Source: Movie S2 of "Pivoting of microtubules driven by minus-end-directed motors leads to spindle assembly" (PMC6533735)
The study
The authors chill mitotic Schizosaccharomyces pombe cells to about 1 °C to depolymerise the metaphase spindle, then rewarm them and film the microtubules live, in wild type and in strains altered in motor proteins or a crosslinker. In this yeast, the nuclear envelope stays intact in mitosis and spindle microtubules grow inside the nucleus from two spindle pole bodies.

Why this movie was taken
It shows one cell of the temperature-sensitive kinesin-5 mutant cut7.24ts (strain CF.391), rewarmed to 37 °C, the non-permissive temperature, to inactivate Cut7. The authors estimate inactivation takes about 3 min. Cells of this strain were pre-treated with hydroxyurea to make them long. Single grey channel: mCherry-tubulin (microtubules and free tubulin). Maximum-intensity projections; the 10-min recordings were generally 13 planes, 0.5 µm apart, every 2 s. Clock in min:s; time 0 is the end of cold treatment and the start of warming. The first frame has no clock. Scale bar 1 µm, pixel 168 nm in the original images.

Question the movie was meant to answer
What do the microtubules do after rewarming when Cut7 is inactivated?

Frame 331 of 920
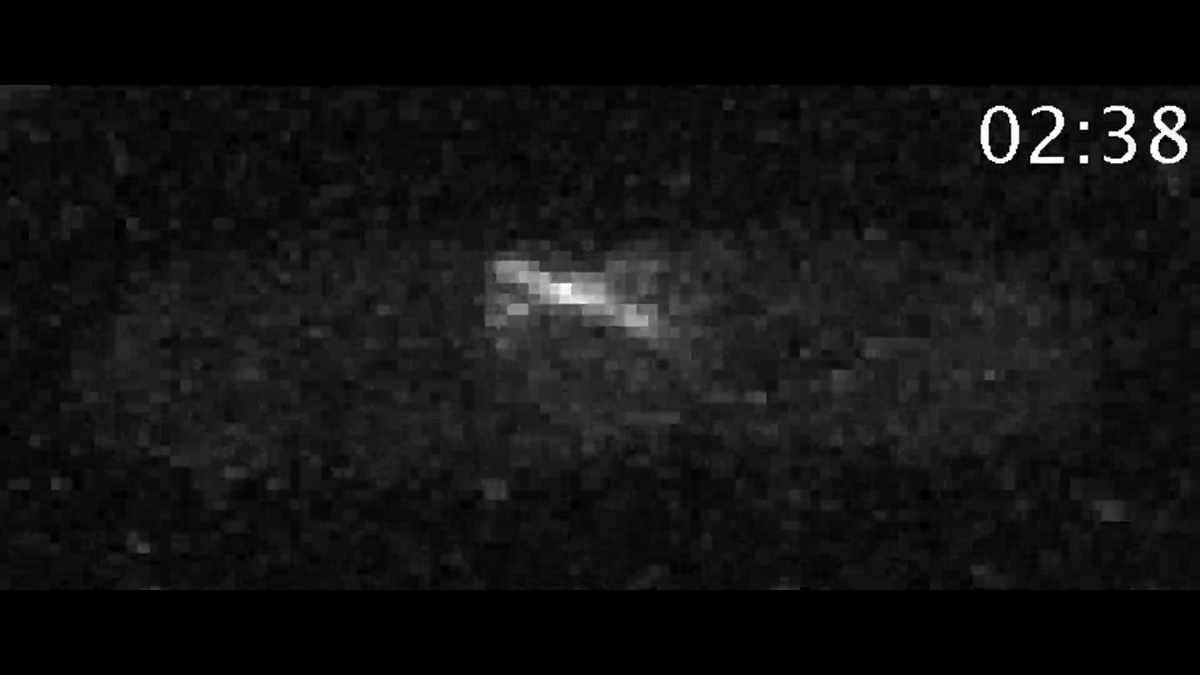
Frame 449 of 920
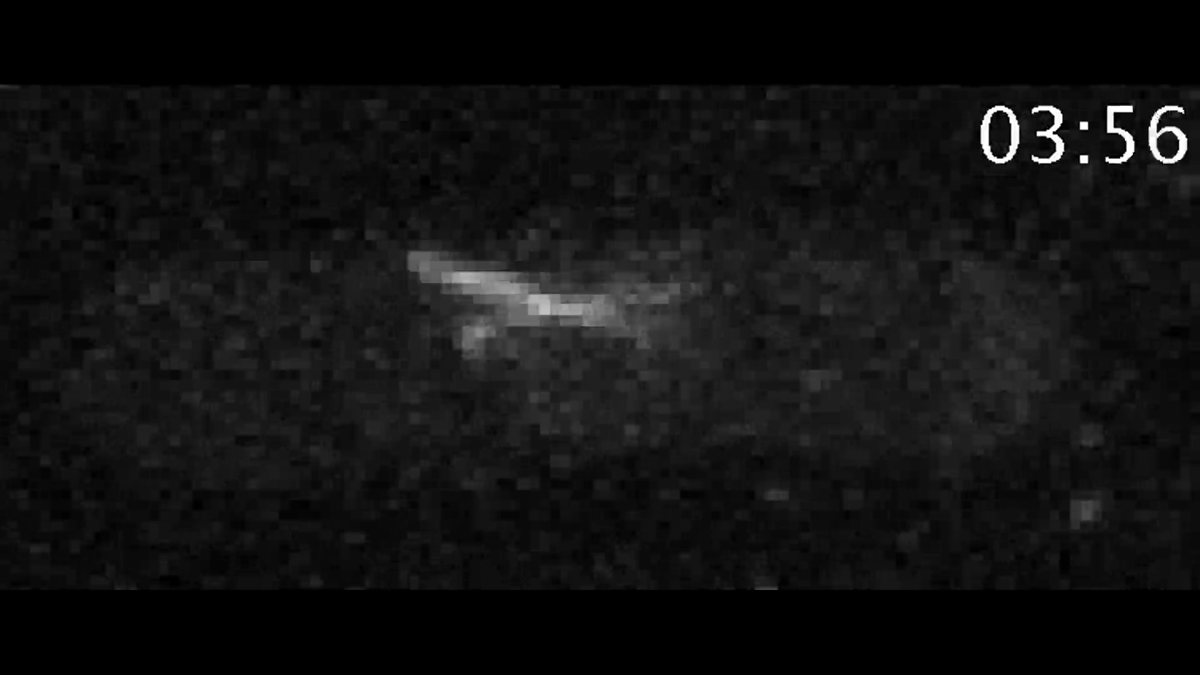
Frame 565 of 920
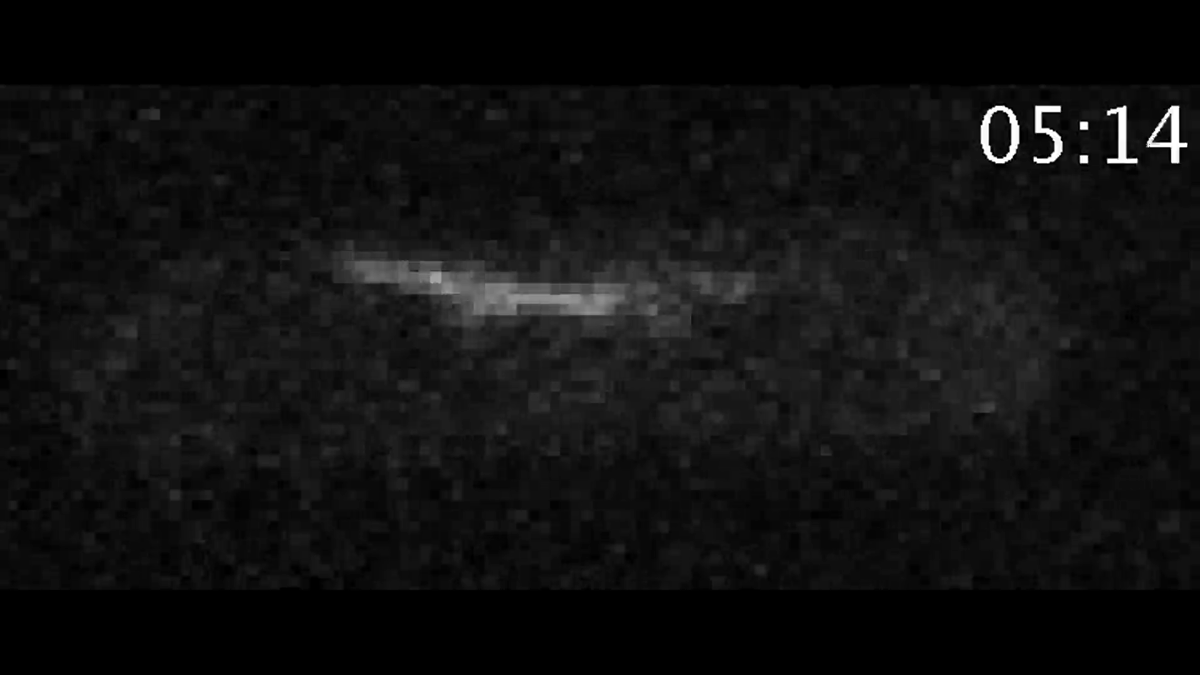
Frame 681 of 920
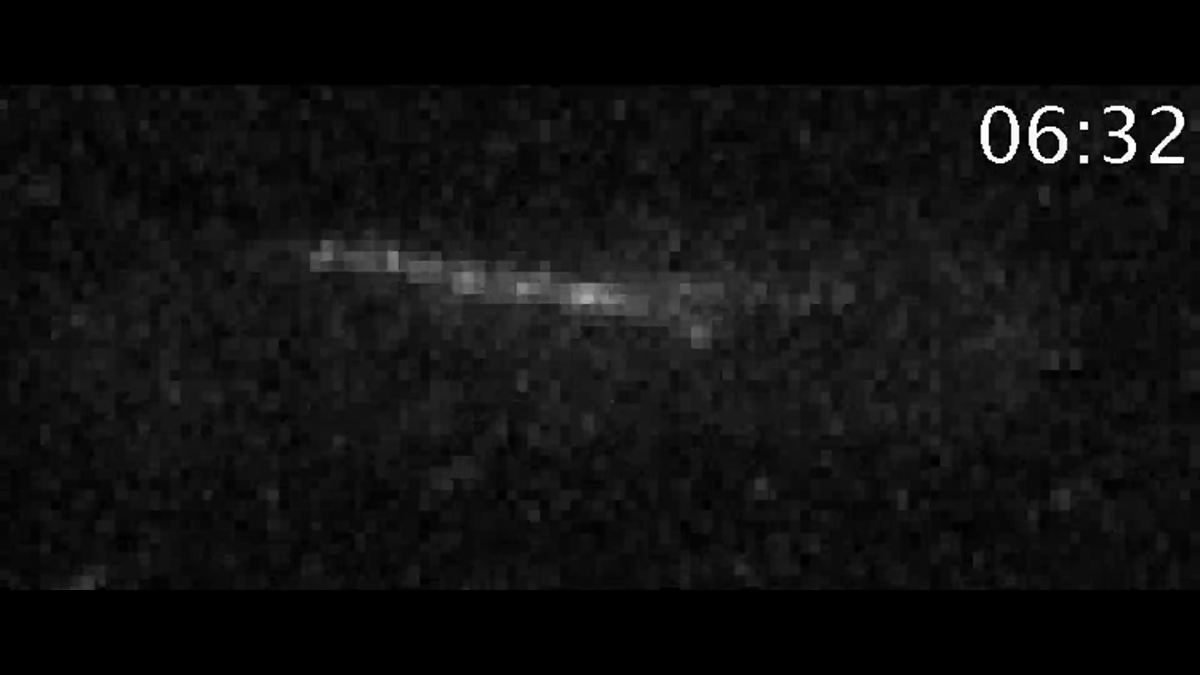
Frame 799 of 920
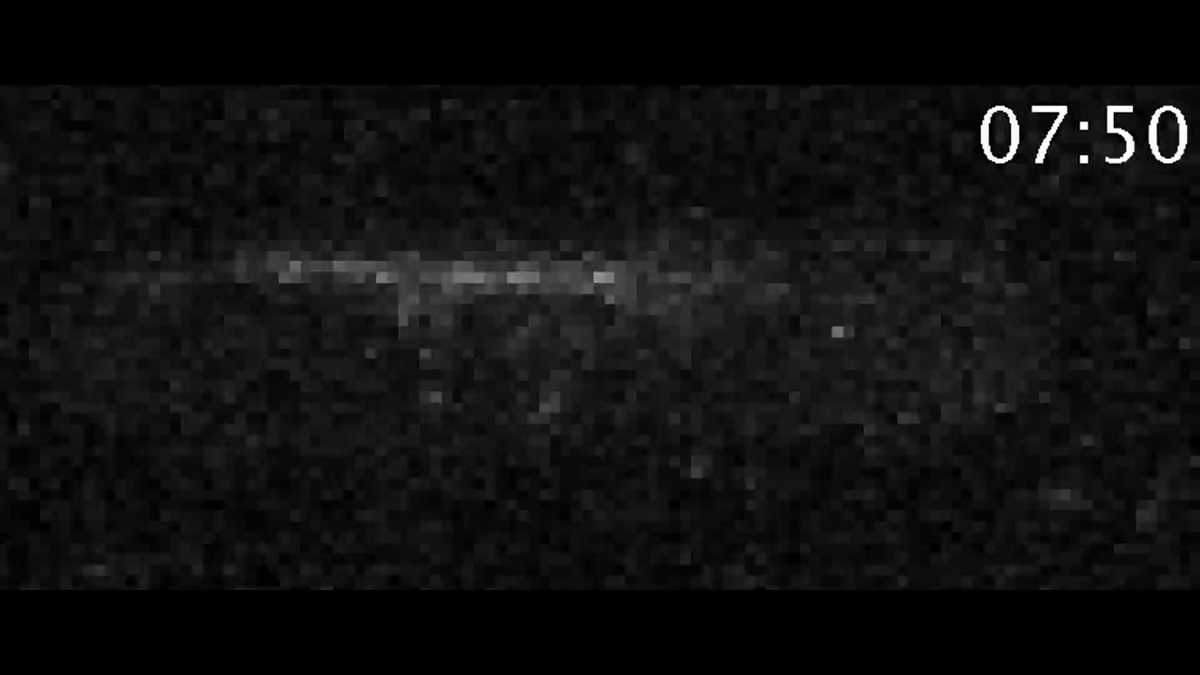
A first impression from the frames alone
Crossed bundles appear to zip back into a longer bar after Cut7 should be inactive. Seen: at 03:54-04:12 a short side arm diverges from the main bundle and the array is bent at its core. By about 05:00-05:40 the arm has drawn close, the core is longer and the bend has straightened. Inference: bundles can still pivot into alignment without Cut7. This is a cleaner test than the first alignment at 00:46-01:46, which happened while Cut7 was probably still partly active. Kinesin-14s, other minus-end-directed activity or Ase1 could drive it. Depolymerisation of the side arm with straightening by growth is the alternative, especially since an arm is seen again there at 05:56 and after 07:00.

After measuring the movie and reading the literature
Crossed bundles flatten, partly by growing longer
In the one filmed yeast cell expected to have lost the motor Cut7, two crossed microtubule bundles came to lie flatter; roughly two thirds of this is what lengthening alone would give, and the side arm that seemed to zip shut opened again about half a minute later, so zipping without Cut7 is neither shown nor excluded.

This rests on one cell and one event. The tests that would settle it (3D angles, marked poles, a readout of Cut7 activity, double mutants) cannot be run from a single-channel projection, so mechanism is untested.

After cold treatment, microtubules from the two poles normally meet at an angle and rotate into one bar. In 14 wild-type cells this last step takes about 10 seconds with pole distance nearly constant (Fig. 2). With Cut7 inactivated the authors report that 1 of 19 late spindles reassembled, the rest often remaining an X. The first reader saw this cell's X apparently zip between 03:38 and 05:40.

What is seen: a four-ended X. Its lower-left fork narrows from about 31 to 8 degrees, the bend halves, and the unresolved core grows from 0.6 to 1.6 um. The arm persists, so it did not simply depolymerise. But the fork reopens: 6 degrees at frame 575, 18 at 607, with non-overlapping bootstrap ranges. The array does not become one bar.

How much closing needs an aligning force? Both bundles lengthen, 3.5 to 5.7 um and 3.1 to 5.5 um. Re-fitted with bootstraps and six choices of start and end, lengthening accounts for 57-76% of the angle change when averaged over order, 66-83% if counted first. My first figure, 83%, was the most favourable. Against the lengthening reading, the height of one bundle halves, and height change alone gives 31-52%; that is what pivoting would look like. The core also grows more than synthetic straight crossings allow. Against zipping, extrapolating the forks finds no zipped stretch, though curved arms bias that measure. I therefore hold lengthening as the larger part, at about 60%, and leave a smaller aligning contribution open.

Projection limits this: whole-array roll is unlikely because the right fork stayed open, but the small arm alone may have swung in depth. Pole identity is inferred by tracing back and by likeness to Fig. S1f, where one pole-marked wild-type cell keeps an X that looks flatter by eye. That hints that flattening does not require Cut7 loss, but it is one unmeasured cell. The brighter upper-left limb remains unexplained.

Cut7 inactivation by 3 minutes is an estimate. Fig. 3b pictures this cell only to 3:00, so the late behaviour is unreported but modest. Alignment without kinesin-5, through Ase1, is already published in a strain also lacking Pkl1. I score the finding low: a real change of shape, not a clean test of Cut7-independent zipping.

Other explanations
(a) Residual zippering without Cut7 (Ase1, Klp9, kinesin-14), about 25%, can coexist with lengthening. For: LL-UR height halves and core lengthens 0.62 to 1.6 um. Against: no zipped stretch by fork extrapolation, fork reopens. Needed tests, not runnable: 3D angle, pre-inactivation at 37 C, double mutants.
(b) LL depolymerises and regrows, about 5%: the fit needs LL throughout.
(c) Projection. Roll of the whole array unlikely: right fork 13 deg [11,14] while left is 6. LL alone swinging in depth, about 25% for the transient; cannot be excluded in a maximum projection.
(d) Residual Cut7 activity: inactivation at 3 min is the authors' estimate; cannot be excluded.
(e) UL and LR are the poles of an elongating spindle with side bundles, about 15%. For: UL is brighter than LR (95 vs 58 at 431), which a single bundle from LR does not explain. Against: authors score the cell as not reassembled; poles in Fig. S1f lie at the lower ends.
(f) Drift or bleaching: not supported.

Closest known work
PMC6533735 (source, opened): same cell and persistent X; leaves out the late flattening and arm reopening. PMC5442317 (opened, passages): nearest outside paper. Without Cut7 and Pkl1, spindles assemble with Ase1, and simulated Ase1 promotes alignment. Same: alignment without kinesin-5. Differs: Pkl1 also absent, poles start adjacent. Left as new: a late partial flattening and one close-and-reopen event in a single post-cold cut7.24ts cell. PMC7290485 (opened, passages): review of Ase1, CLASP and Klp9 pathways. PMC6517423 (opened, passages): Klp9 and Ase1 in anaphase B. PMC7311174 (opened, passages): model in which kinesin-14 aligns microtubules. PMC6826280, PMC6616649: abstracts only.

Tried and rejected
The earlier '83% from lengthening' was a single start/end and order choice; replaced by 57-76% order-averaged over six windows. Free-core model stayed near its start length (0.36 um), so it is not evidence on overlap. Straight-rod model degenerate after frame ~700. Extrapolated core unusable after 687 and biased by curved arms. Depolymerise-and-regrow and whole-array roll not supported. Flattening in Fig. S1f was judged by eye only. Bootstraps resample 7 neighbouring exposures and cover image noise, not model error.

